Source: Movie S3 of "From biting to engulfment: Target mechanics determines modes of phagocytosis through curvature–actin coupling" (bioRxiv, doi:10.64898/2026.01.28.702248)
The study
The authors combine membrane simulations with experiments to ask how the mechanical properties of a target affect the way a phagocyte interacts with it. One set of experiments mixes cultured macrophages with giant unilamellar vesicles (GUVs), cell-sized lipid vesicles whose membrane tension is set by the sucrose solution inside them.

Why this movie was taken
It is an example with low-tension GUVs (filled with sucrose hypoosmotic to PBS, about 270 mOsm). Macrophages are green: LifeAct-GFP labels actin, and the legend says CellTracker Green CMFDA also labels the cytosol, so both share one colour. GUVs are magenta, from the fluorescent AlexaFluor 647 anti-biotin antibody that opsonizes them. Single panel, live spinning-disk confocal microscopy, 60x objective, 37°C. Frames are 30 s apart; 23 frames, so about 11 min. No clock or scale bar is visible in the first and last frames; GUVs were made 10 to 100 µm in diameter. The macrophage line is not stated.

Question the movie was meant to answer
How do macrophages interact with low-tension antibody-coated GUVs over time, and what happens to the vesicles?

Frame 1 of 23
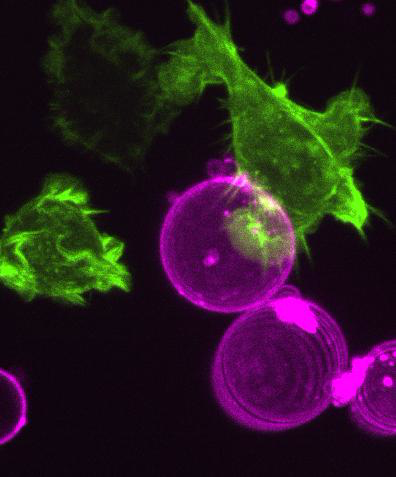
Macrophages are meeting antibody-coated lipid vesicles that have no cytoskeleton, so any force deforming a vesicle comes from the phagocyte or the membrane itself. Normally, Fcγ receptors bind the IgG on a target and signal through Syk to Arp2/3-driven actin, which pushes the macrophage membrane around the target as a cup. Because these GUVs hold hypoosmotic sucrose, they should lose water in PBS and gain slack membrane. The experiment asks whether a phagocyte engulfs such a soft target whole, shoves it away or pulls pieces from it; in related work with RAW 264.7 macrophages, low-tension GUVs were nibbled and high-tension ones engulfed (PMC12716991).

One macrophage has already engaged a GUV about as large as its own cell body. LifeAct/CellTracker signal overlaps the near side of the vesicle, with a bright, branched focus and thin filopodia-like spikes there, probably a protrusion spreading over or under the vesicle. Opsonin is concentrated in spots at this contact, perhaps clustered antibody or gathered membrane, yet the GUV remains round and no cup encloses it. It touches a second GUV of similar size. That vesicle's off-centre rings need not be inner membranes: the view looks like several depths merged, and a drifting sphere recorded slice by slice would leave such rings. A neighbouring macrophage, not touching any vesicle in view, carries curved actin ruffles, so ruffling here does not require target contact.

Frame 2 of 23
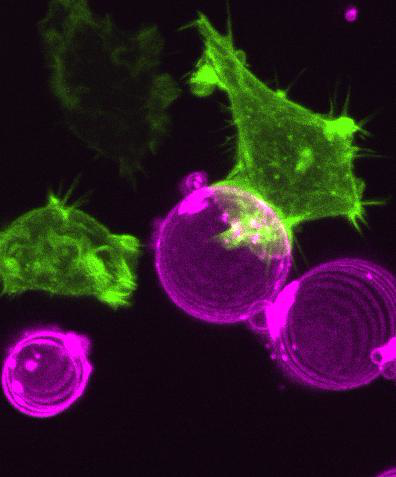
The engaged macrophage is strengthening its actin response where it touches the GUV. The earlier branched focus has become a broader cluster of bright LifeAct/CellTracker clumps surrounding several opsonin spots, consistent with Fcγ receptor signalling driving Arp2/3 assembly at discrete sites. The spots could be clustered antibody or small membrane pieces being pinched or pulled in; a view that merges depths cannot separate these. The GUV stays round and no cup closes around it, so the force appears local so far.

The same cell is also drawing in other protrusions: the lobe on its far side and the one near its narrow end have condensed into bright knots, which may free membrane for the contact or be ordinary motility. The engaged GUV shifts by only about a tenth of its diameter while its free neighbour swings around it by more than half a diameter, suggesting that the macrophage is holding it. The second macrophage rearranges its ruffles, now strongest on the side facing the GUV, but has not touched it.

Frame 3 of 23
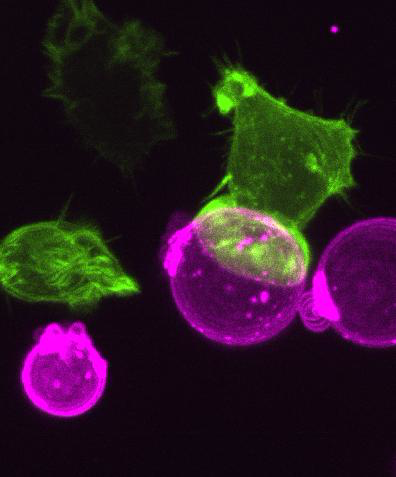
The macrophage has shifted from scattered actin clumps to a broad, coherent contact, as expected when separate Fcγ receptor sites merge into one phagocytic front. LifeAct/CellTracker signal now fills a smooth-edged, lens-shaped patch across roughly a third of the GUV profile, with a thick band hugging the vesicle's near shoulder. Opsonin outlines the patch's far edge: either antibody is gathering at the advancing margin, or the soft membrane is being flattened or dented by a macrophage lobe. A few opsonin spots remain inside, but no piece has visibly left the vesicle.

The cell has pulled in its narrow end, where bright actin now rings a dark space, perhaps a macropinosome, and its body narrows toward the GUV.

The GUV's dense opsonin patch and its attached neighbour have turned in the same direction by a similar amount, so the vesicle itself is rotating; the neighbour's earlier swing may therefore not show that the macrophage held the GUV fixed.

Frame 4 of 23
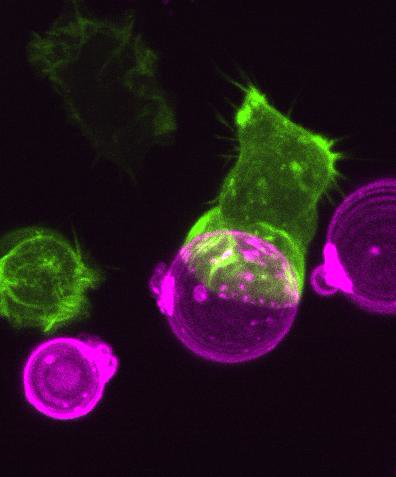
The macrophage is organising its contact into an early phagocytic cup while the vesicle starts to move away ahead of it. LifeAct/CellTracker signal now flanks the GUV on both shoulders, and the patch ends in a nearly straight front spanning the vesicle, close to its equator on one side, as expected of a cup rim seen almost edge-on. The continuous opsonin outline has become a row of spots at that front, perhaps clustered antibody–receptor sites or small membrane buds. Inside, actin gathers into a bright branched ridge alongside dense opsonin. The GUV's outline remains round, which fits spreading around it, although a dent in the face covered by the lobe would not show in the outline. No piece has visibly come away.

In the past minute the GUV has been displaced by about a third of its diameter, away from the cell body, which is narrower and lined up behind the cup. The cell may be pushing its target as well as covering it. The dark space at the cell's far end is gone, probably as membrane and actin are redistributed.

The neighbouring GUV has separated, so it was not firmly attached. A lone GUV has also turned, so rotation alone is not evidence of macrophage pulling. The second macrophage has withdrawn its pointed lobe and rounded up beside that lone GUV.

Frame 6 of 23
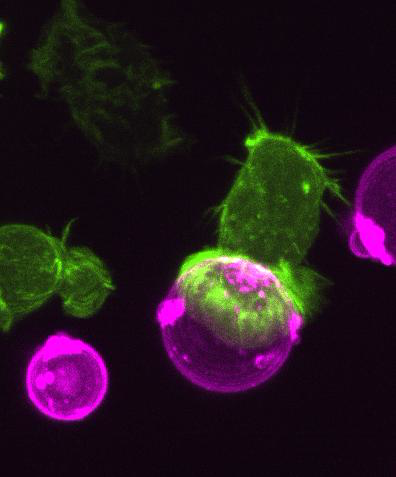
The macrophage is extending its contact along one face of the GUV, and displacing the vesicle, while the cup walls fail to keep pace. The straight front has become a convex tongue past the vesicle's equator, with actin streaks running toward its edge, as expected of Arp2/3-driven protrusion. At the shoulders the rim has gained little, and on one side a fan-like ruffle now splays away from the GUV, so the cup remains open and lopsided.

Opsonin spots no longer line the front, which weakens the idea that they mark sites at the advancing rim; dense opsonin now sits near the cup base. Rearward actin flow may have dragged antibody and receptors there, but vesicle rotation could do the same. The GUV stays round and similar in size, with no clear loss of membrane.

The GUV has now travelled about 0.6 of its diameter since the first frame, while over the last minute the lone GUV hardly moved, so the movement is not shared drift. The cell's rear retracts at a similar pace, leaving thin fibres, so the cell is crawling behind a target that it pushes or carries at its front. The second macrophage now has an actin-rich lobe joined by a narrow neck, touching no vesicle; it could instead be another cell.

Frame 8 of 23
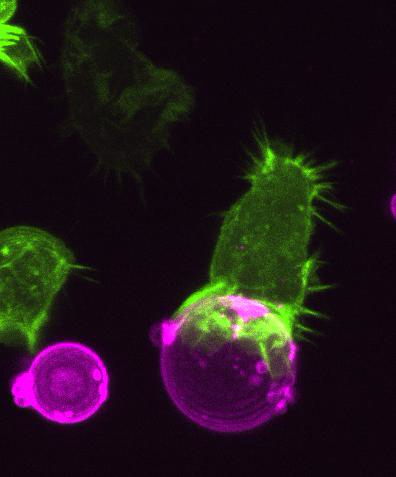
The macrophage has lost ground on the GUV but keeps driving it forward. The tongue that had passed the vesicle's equator first became patchy, then withdrew, leaving bright LifeAct/CellTracker clumps near the cup base and one narrow strand along a shoulder. Protrusion has probably given way to actin disassembly and contraction. The side ruffle brightened briefly, then collapsed into spikes.

Meanwhile the GUV advanced by about 0.3 of its diameter in a minute although the cell's rear, now fringed with fibres, moved much less, so the cell body lengthened between them. This favours pushing against an anchored rear over simple crawling, though the forces themselves are not reported. A soft, unanchored target can be shoved away before a cup closes.

Opsonin at the base has compacted from grains into a dense cap, with a short streak between the actin clumps. The vesicle's shoulder patches turned little, so inward actin-driven gathering is now likelier than rotation. Faint opsonin specks in the cell body may be the first swallowed fragments, but they are too dim to establish trogocytosis, the nibbling of target pieces. The GUV keeps its size and round outline. The second macrophage has absorbed or withdrawn its lobe and now points a process at the lone GUV, without clear engagement.

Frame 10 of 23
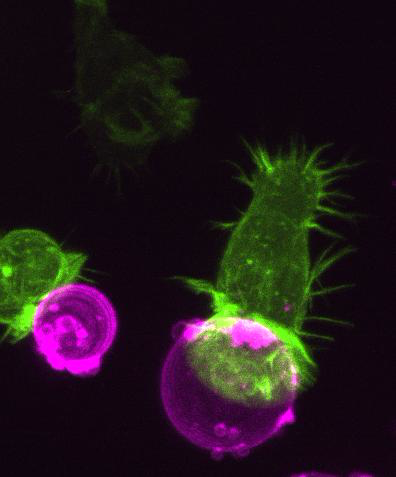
The macrophage renews its advance: within 30 s a dense, smooth-edged lobe spread past the GUV's equator on one side, then broadened across the vesicle. The earlier retreat was therefore one phase of a protrude-and-withdraw cycle, not failure of the contact. LifeAct/CellTracker signal fills the lobe as a mesh with brighter clumps, suggesting renewed Arp2/3 assembly, while actin at both shoulders splays away, so the cup remains open. The GUV has now been displaced by about one full diameter since the first frame, and the cell is still lengthening behind it, as expected if protrusion pushes the target as much as it wraps it.

The opsonin cap stays at the cup base, and a distinct opsonin spot lies inside the cell profile, increasingly separated from the GUV. This strengthens the case for a nibbled fragment, though a view merging depths cannot exclude a piece lying on or under the cell. At one shoulder a small round vesicle hangs from the opsonin patch, a possible ready-made morsel. The GUV remains round and similarly sized.

The second macrophage has now engaged the lone GUV. Its pointed process shortened as the vesicle moved toward it and turned, and a bright actin knot formed at their contact, probably reflecting capture and contractile pulling; the first GUV moved oppositely, arguing against shared drift.

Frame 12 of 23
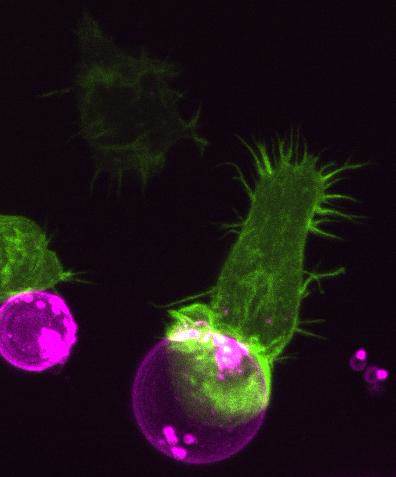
The macrophage drives its renewed lobe deeper over the GUV, then partly loses it. Within 30 s the sharp-edged LifeAct/CellTracker lobe became a tongue reaching well past the equator. It then turned diffuse and shifted against one side wall, probably as actin disassembled. The cell covers one side of the vesicle and leaves the other bare, while its body keeps lengthening and the GUV moves a further quarter of its diameter away from a nearly stationary rear.

The shoulders now look more active in fragment-taking. A ruffle folded over the opsonin patch at one shoulder, which became compressed against bright actin with a small curved opsonin outline inside the fold, where a small vesicle hung a minute ago. The central opsonin cap has broken into clumps and strands, and two dim specks lie in the cell profile. Together these fit nibbling of slack membrane or attached vesicles, but no pinch-off is resolved and the GUV's size is unchanged.

The second macrophage keeps contact, but its actin knot shrank and faded without forming a cup, while a large ruffle flared elsewhere and collapsed. Capture there may be weaker than I suggested.

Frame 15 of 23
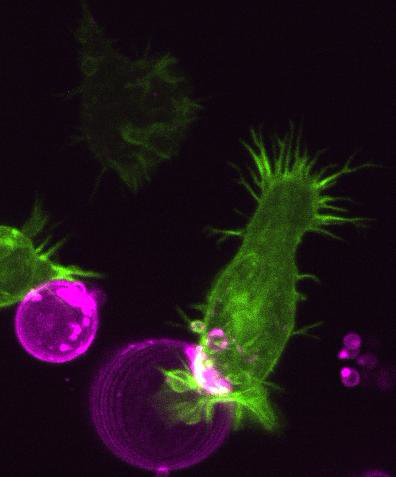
The macrophage appears to take in a discrete piece while failing to hold its cup. Its lobe first spread over about two thirds of the GUV face as a ruffled sheet, then within a minute shrank to small folds as the GUV jumped aside by a quarter of its diameter. Thus even the broadest coverage so far did not trap the target, which slips away from the protrusion.

The small opsonin outline caught under the shoulder ruffle opened into a clear ring, and now lies within the cell profile, separate from the GUV. This is the strongest sign yet of piecemeal uptake, though a view merging depths cannot prove that it is sealed inside. Its source is probably not freshly torn membrane: a small round vesicle hung from this same shoulder patch minutes earlier, before the ruffle folded over it. The GUV has not visibly shrunk.

The central opsonin cap became a large patch, then a crescent at the contact, probably compressed by actin and turned edge-on. On the second macrophage's GUV, a similar patch resolves into tiny vesicles away from the cell, so these patches are partly vesicle clusters rather than only clustered antibody.

The second macrophage extends actin spikes beside its GUV, still without a cup.

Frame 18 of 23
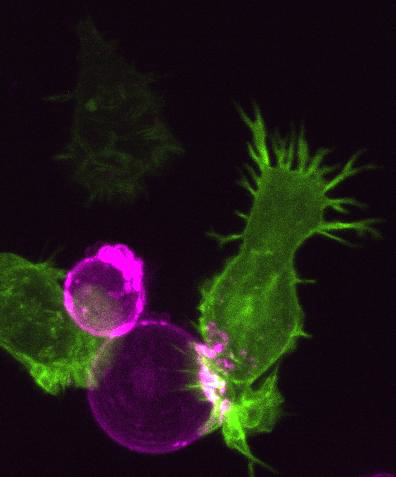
The first macrophage has drawn its broad lobe off the GUV face and now works on it from a narrow contact, which favours piecemeal removal over whole engulfment. The actin sheet there collapsed into long spikes, probably filopodia or retraction fibres, which then shortened. Protrusion itself did not stop: a large ruffled fan spread beside the GUV, past the contact rather than around it, and then shrank. Early in this change, the opsonin crescent was split by actin, with one clump on the GUV side and another on the cell side. Several opsonin clumps now sit within the cell profile, and the ring taken in earlier has become irregular, as expected of slack membrane being compressed. A vesicle cluster breaking apart could look similar, and the GUV stays round without clear shrinkage.

The two GUVs have met. The first made most of the approach as it moved away from its own cell; the second then advanced against it with its macrophage behind. That macrophage's lobe spread into both vesicle profiles, probably underneath them, so both cells may now share one target. Its sustained hold corrects my suggestion that capture was weak. The vesicle cluster on its GUV bulges away from the cell, so its lumps there need no local phagocyte force.

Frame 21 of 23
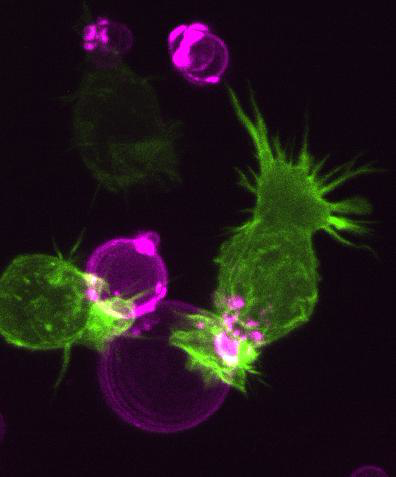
The first macrophage keeps handling opsonized membrane at the contact in pieces while the GUV persists, which strengthens the case for trogocytosis over whole engulfment. The opsonin ring briefly looked round again, so its earlier irregularity need not have meant compression; compact spots then replaced it in the nearby cell profile, probably small fragments or a collapsed vesicle. More opsonin now lies on the cell's side of the GUV outline than three minutes ago, though this includes the contact patch and sealed uptake remains unproven. The large opsonin crescent condensed into a thick patch now flanked by dense actin, as if being squeezed toward the cell. The GUV's diameter is unchanged.

The broad lobe was only temporarily given up: the cell regrew a fan with fine actin streaks, which then crumpled into bright folds, another protrude-and-withdraw cycle.

The second macrophage pulled back from the first GUV, so sharing was transient, and rounded up. It concentrates actin around opsonin loops on its own GUV, perhaps starting to nibble there. That GUV rolled rapidly, so its shifting vesicle cluster does not report uptake. Newly arrived GUVs show no clear actin response.

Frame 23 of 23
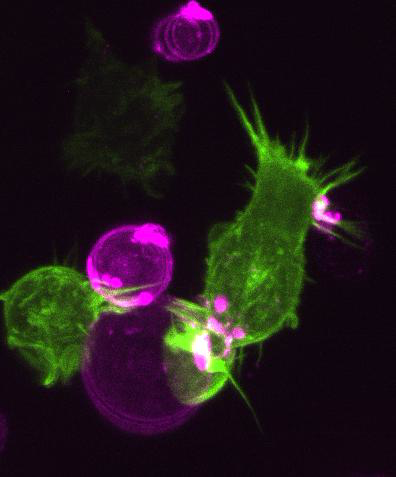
The first macrophage ends the movie still cycling at its GUV rather than engulfing it. Its fan collapsed into spikes, then within 30 s a smooth lobe spread back over one face, with a dense actin edge along the shoulder. The opsonin patch narrowed into a band at the contact and then a plug gripped by bright actin on both sides, probably where force is concentrated. Beside the plug, several opsonin spots now border a dark space, perhaps a vacuole or another small vesicle. It lies closer to the contact than the earlier ring did, and compact spots persist near that ring's former place, so the two are probably different structures. Opsonin stays in the cell profile while the GUV stays round and similar in size. Together this favours trogocytosis, without proving sealed uptake.

At the cell's other end, a newly arrived opsonin cluster now overlaps its spikes, consistent with filopodial capture.

The second macrophage lost its dense actin and opsonin loops at its GUV, keeping only thin strands across it, which weakens my suggestion of nibbling there.

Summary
Macrophages use Fcγ receptors to bind the antibody on a target and build Arp2/3-driven actin around it, as known from other work. Here one macrophage was already attached to a GUV about as large as its own cell body at 0 min. It organised scattered actin clumps into a lopsided, open cup by 1.5 min, but the front had withdrawn by 3.5 min. Meanwhile the GUV moved away ahead of the cell, by about one vesicle diameter by 4.5 min, while a lone GUV hardly moved over 1–3.5 min. The cell first crawled behind it; from about 2.5 min its rear slowed and the body lengthened, consistent with pushing. The lobe advanced and retreated repeatedly: renewed at 4 min, covering about two thirds of the GUV face at 6 min, small folds at 7 min, and another smooth lobe at 11 min. Opsonin gathered at the cup base as a cap by 3.5 min, an actin-flanked crescent at 7 min and a gripped plug at 11 min. Opsonin specks lay in the cell profile from about 3.5 min and a ring from about 7 min, consistent with piecemeal uptake. The GUV stayed round and similar in diameter. A second macrophage engaged a smaller GUV from about 4 min without forming a cup.

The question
The movie answers this partly. Both macrophages bind low-tension GUVs and neither engulfs one whole within 11 min. The first probably pushes its target, then nibbles it (trogocytosis): an opsonin spot lies in the cell at frame 10, a ring beside the contact at frame 15, and several pieces around an actin-gripped plug at frame 23. No pinch-off or sealed uptake is resolved, because the view appears to merge depths. Small vesicles on the GUV could supply these pieces; one hung at the shoulder where the ring later formed. The unchanged diameter does not exclude loss of a little slack membrane. In the study's companion movie, taut GUVs are wrapped within about 2 min, but they are smaller relative to the cell than this first GUV, so size could also matter here. Related work found nibbling at low and engulfment at high membrane tension, and switched one GUV between them by suction (PMC12716991).

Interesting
1. Pushing and wrapping may use the same protrusion. The GUV moves while the lobe both advances and retreats, and jumps aside by a quarter diameter as the broadest lobe collapses. A free, slack target may slip away before a cup closes. Confidence is high for the displacement, moderate for pushing as its cause. Holding the GUV with a pipette at fixed low tension would test whether preventing escape favours biting or wrapping.

2. The lobe rebuilds within 30 s and collapses over minutes, so the cup may stall because protrusions fail to hold, rather than because actin assembly stops. I am confident of the cycling but not its cause. Faster imaging with Arp2/3 or myosin II inhibitors, across GUV sizes and tensions, could separate explanations.

3. Macrophages may preferentially take loose vesicles already on the GUV, since clusters decorate several GUVs and the best ring arose where one hung. Confidence is low to moderate. Comparing GUVs with and without attached vesicles, using pH-sensitive opsonin to detect acidified internalised pieces, would test it. Fading cannot measure antibody loss here: opsonin over the engaged GUV fell by about half, but over the second GUV by about 40%, so bleaching probably explains much of it.

